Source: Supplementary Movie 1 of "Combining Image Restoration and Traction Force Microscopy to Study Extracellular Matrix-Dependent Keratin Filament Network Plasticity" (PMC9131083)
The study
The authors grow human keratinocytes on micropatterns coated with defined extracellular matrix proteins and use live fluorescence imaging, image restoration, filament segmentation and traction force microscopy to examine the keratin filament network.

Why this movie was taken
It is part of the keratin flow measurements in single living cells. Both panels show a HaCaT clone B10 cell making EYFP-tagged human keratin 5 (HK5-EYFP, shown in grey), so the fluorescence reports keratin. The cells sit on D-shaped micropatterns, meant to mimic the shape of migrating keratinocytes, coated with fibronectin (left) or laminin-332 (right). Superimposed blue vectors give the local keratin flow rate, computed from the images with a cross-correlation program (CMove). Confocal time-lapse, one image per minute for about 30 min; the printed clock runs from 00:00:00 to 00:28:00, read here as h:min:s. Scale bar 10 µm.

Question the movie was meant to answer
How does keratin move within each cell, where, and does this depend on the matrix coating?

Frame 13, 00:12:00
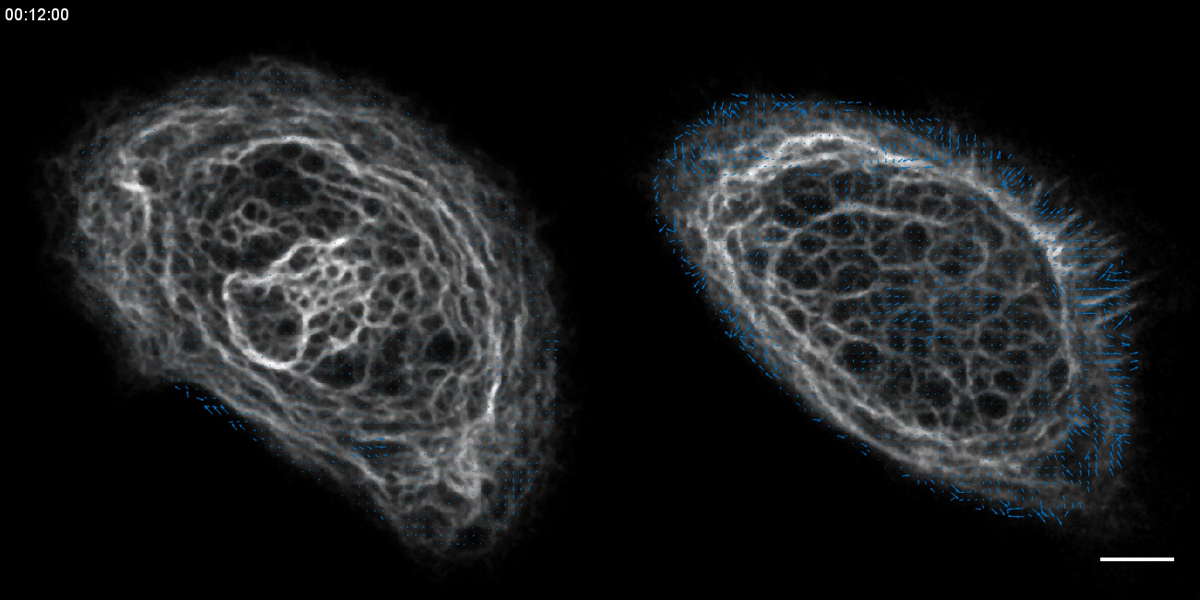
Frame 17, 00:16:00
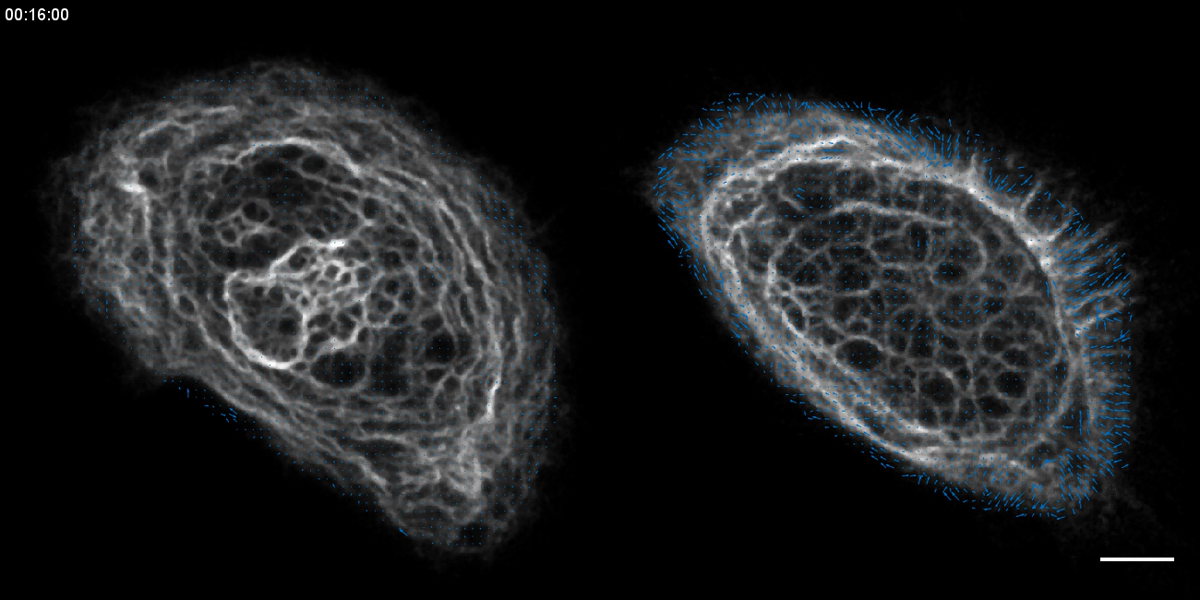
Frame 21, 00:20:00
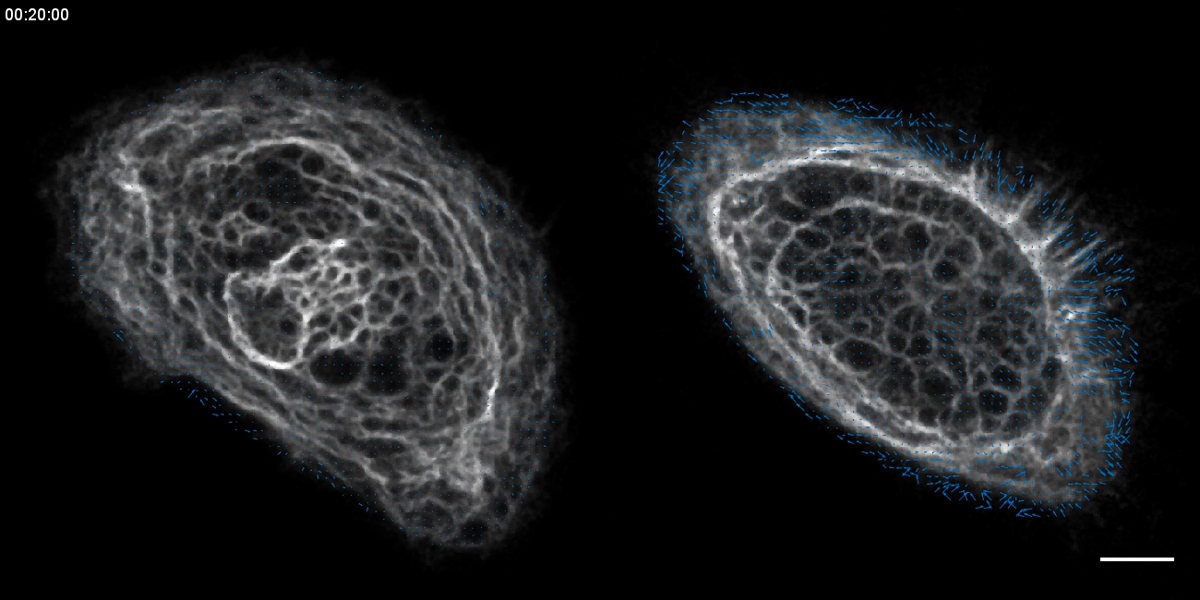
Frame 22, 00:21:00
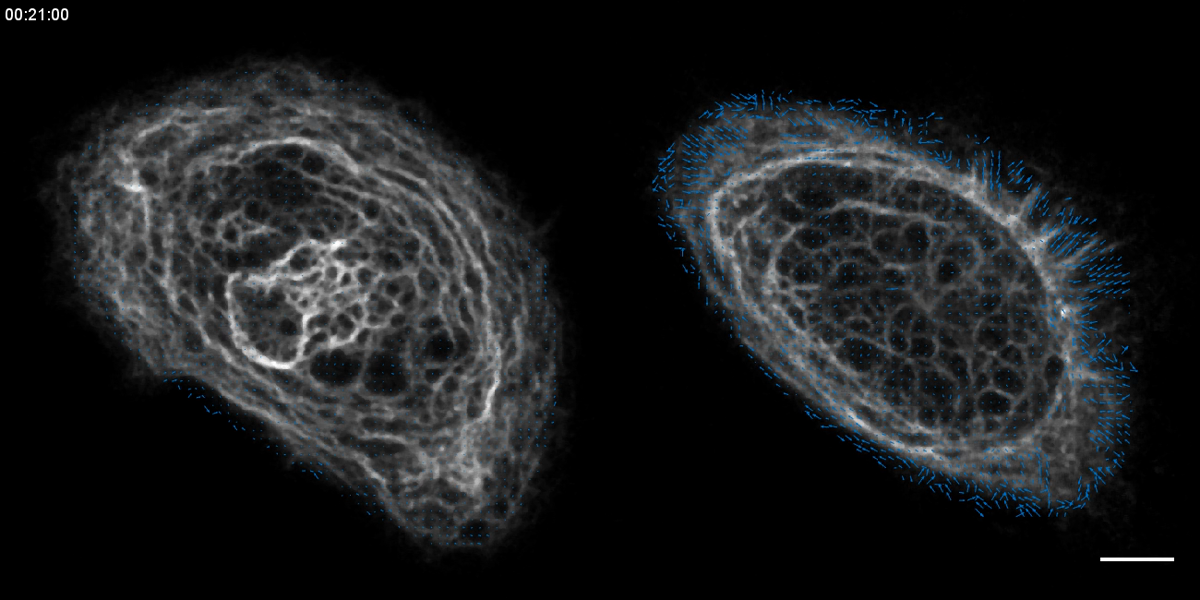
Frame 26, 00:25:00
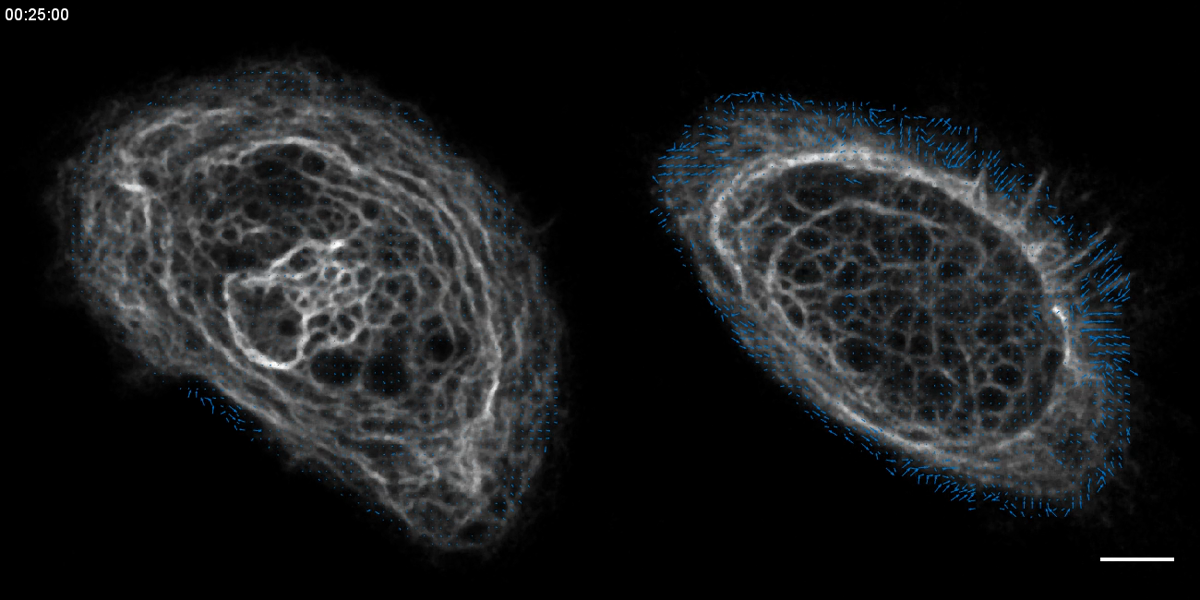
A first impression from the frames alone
Spaced radial keratin strands coarsen into tapered spikes with tent-shaped bases on the ring. Seen: many fine radial strands become fewer, thicker and clearly spaced by minute 16. Several pull the ring contour into tents, one attachment opens into a small loop, and the spike nearest the former knot end shrinks into the ring by minute 28 while its taller neighbor persists. Inference: strands zip together and stay tethered to outer anchors while the ring moves inward, and release individually. The anchors could be focal adhesions, hemidesmosome-like sites, retraction fibres or radial actin bundles; none is labelled. Such spikes are not evident on fibronectin.

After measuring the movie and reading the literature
Keratin spokes lengthen as the ring retracts
In one skin cell on laminin, the thick keratin ring slid inward by about 5 micrometres while spoke-like strands between it and the cell edge grew brighter, but their number did not fall as first claimed, and whether they are anchored was not tested.

Missing tests come first. Nothing in this movie labels an anchor or measures tension, no strand tip was tracked, and the outer limit of signal was not compared with gaps between strands. Everything below concerns one laminin cell and one fibronectin cell.

The laminin cell starts with a thick keratin ring near its curved edge and some short spokes. Over twenty minutes the ring moves inward from a mean radius of 30.4 to about 25.5 um, then stops. In the margin it leaves, radial spokes become brighter; three positions persist for more than ten minutes.

The blue vectors point the same way, so I tested whether they create the spokes. Overlay-free pixels show the same profile, while vectors painted on a spoke-free image give 6-12% of the contrast from frame 13, though 25-51% in frames 1-7. The spokes are real, but part of their brightest phase is a panel-wide rise in intensity.

The headline change, many strands coarsening into fewer, is not supported: 4-9 strands are counted throughout, with no trend in width, by a counter that works on synthetic profiles. Close to the ring the count dips from 8-9 to 5-6 and peaks widen during frames 15-22, then recover, so bases may merge for a time. Tents are modestly supported: the ridge bulges at 9 of 18 spike measurements and 1 of 12 gap measurements. One loop is visible by eye. The leftmost spike fades at its outer end, though its lower part does not.

Tethering remains an inference. Up to frame 13 the outer limit of signal holds at 5 of 5 positions while the ring withdraws. By the end only 2 of 5 have held; one lost 3 um and two moved in almost as far as the ring. This could be late release, or loss of the whole margin. The outer limit includes diffuse edge signal. Uncovering of existing spokes, actin bundles, retraction fibres and growth from the edge remain open.

The fibronectin cell has no field of spokes, but does have one faint forked spike, so no matrix effect can be claimed from one cell each. Movie 2 cannot resolve spokes.

The source paper uses this movie for flow rates and does not mention spokes in text, Figure 1 or legends; Figure 3B was not opened. The same laboratory had shown retracting keratin held by straight radial bundles at labelled beta4 sites in drugged HaCaT cells. What is left as new is one undrugged cell with a similar appearance.

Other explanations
Not exclusive. 1) Uncovering: spokes already existed and show better as the ring leaves. FOR: spaced spokes at frame 1, flat count, projected planes. AGAINST: contrast of three tracked positions rises. About 0.4. 2) Radial actin bundles with focal adhesions, or retraction fibres. FOR: keratin flow follows actin. AGAINST: nothing labelled, cannot be separated. About 0.35. 3) New filaments growing from marginal adhesions and joining the ring. FOR: known at nascent hemidesmosomes; strands appear at -47 and -63 deg during the movie. AGAINST: no detached particles were seen, but none were searched for. About 0.3. 4) Vector overlay artefact: excluded for the strands, not for fine base detail in frames 16-21. 5) Focus, gain or display change: explains part of the rise and fall around frame 21, not ring retraction. 6) Oblique filaments crossing the focal plane: cannot be tested here. 7) Zipping: count flat; only a temporary dip near the ring.

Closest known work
Nearest: PMC7924876 (Moch and Leube 2021; opened). Same: HaCaT B10, laminin-332-rich matrix, retracting keratin network, straight thickening radial bundles, attachment to beta4/BPAG-1 sites, force inferred. Differs: actin and tubulin inhibitors, labelled anchors. Left as new: the same appearance in 1 undrugged patterned cell, without anchors shown. PMC7067805 (passages): inward keratin flow fastest at edge, tied to actin; no spokes in passages read. PMC13558057 (passages): rim-and-spoke keratin called common in epithelial cells; star bundles under stretch at cell-cell junctions over hours. PMC4805305 (passages): plectin loss, faster keratin movement without hemidesmosome-like structures.

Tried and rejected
Radial-orientation index for the laminin cell: blurred control gave similar values after frame 9, not used. First overlay control with 6 px isotropic blur: strands survived the blur, replaced by tangential smoothing. First width table: negative widths from an extrapolated ring fit, redone. Taper by half-height width: too noisy. Tracks at -24 and -27 deg merge into one path, counted once. Ring fit at 10 deg jumps inward, excluded. My earlier statement that the inner ring edge shows no pull was wrong: the averages differ by about 0.3 um.

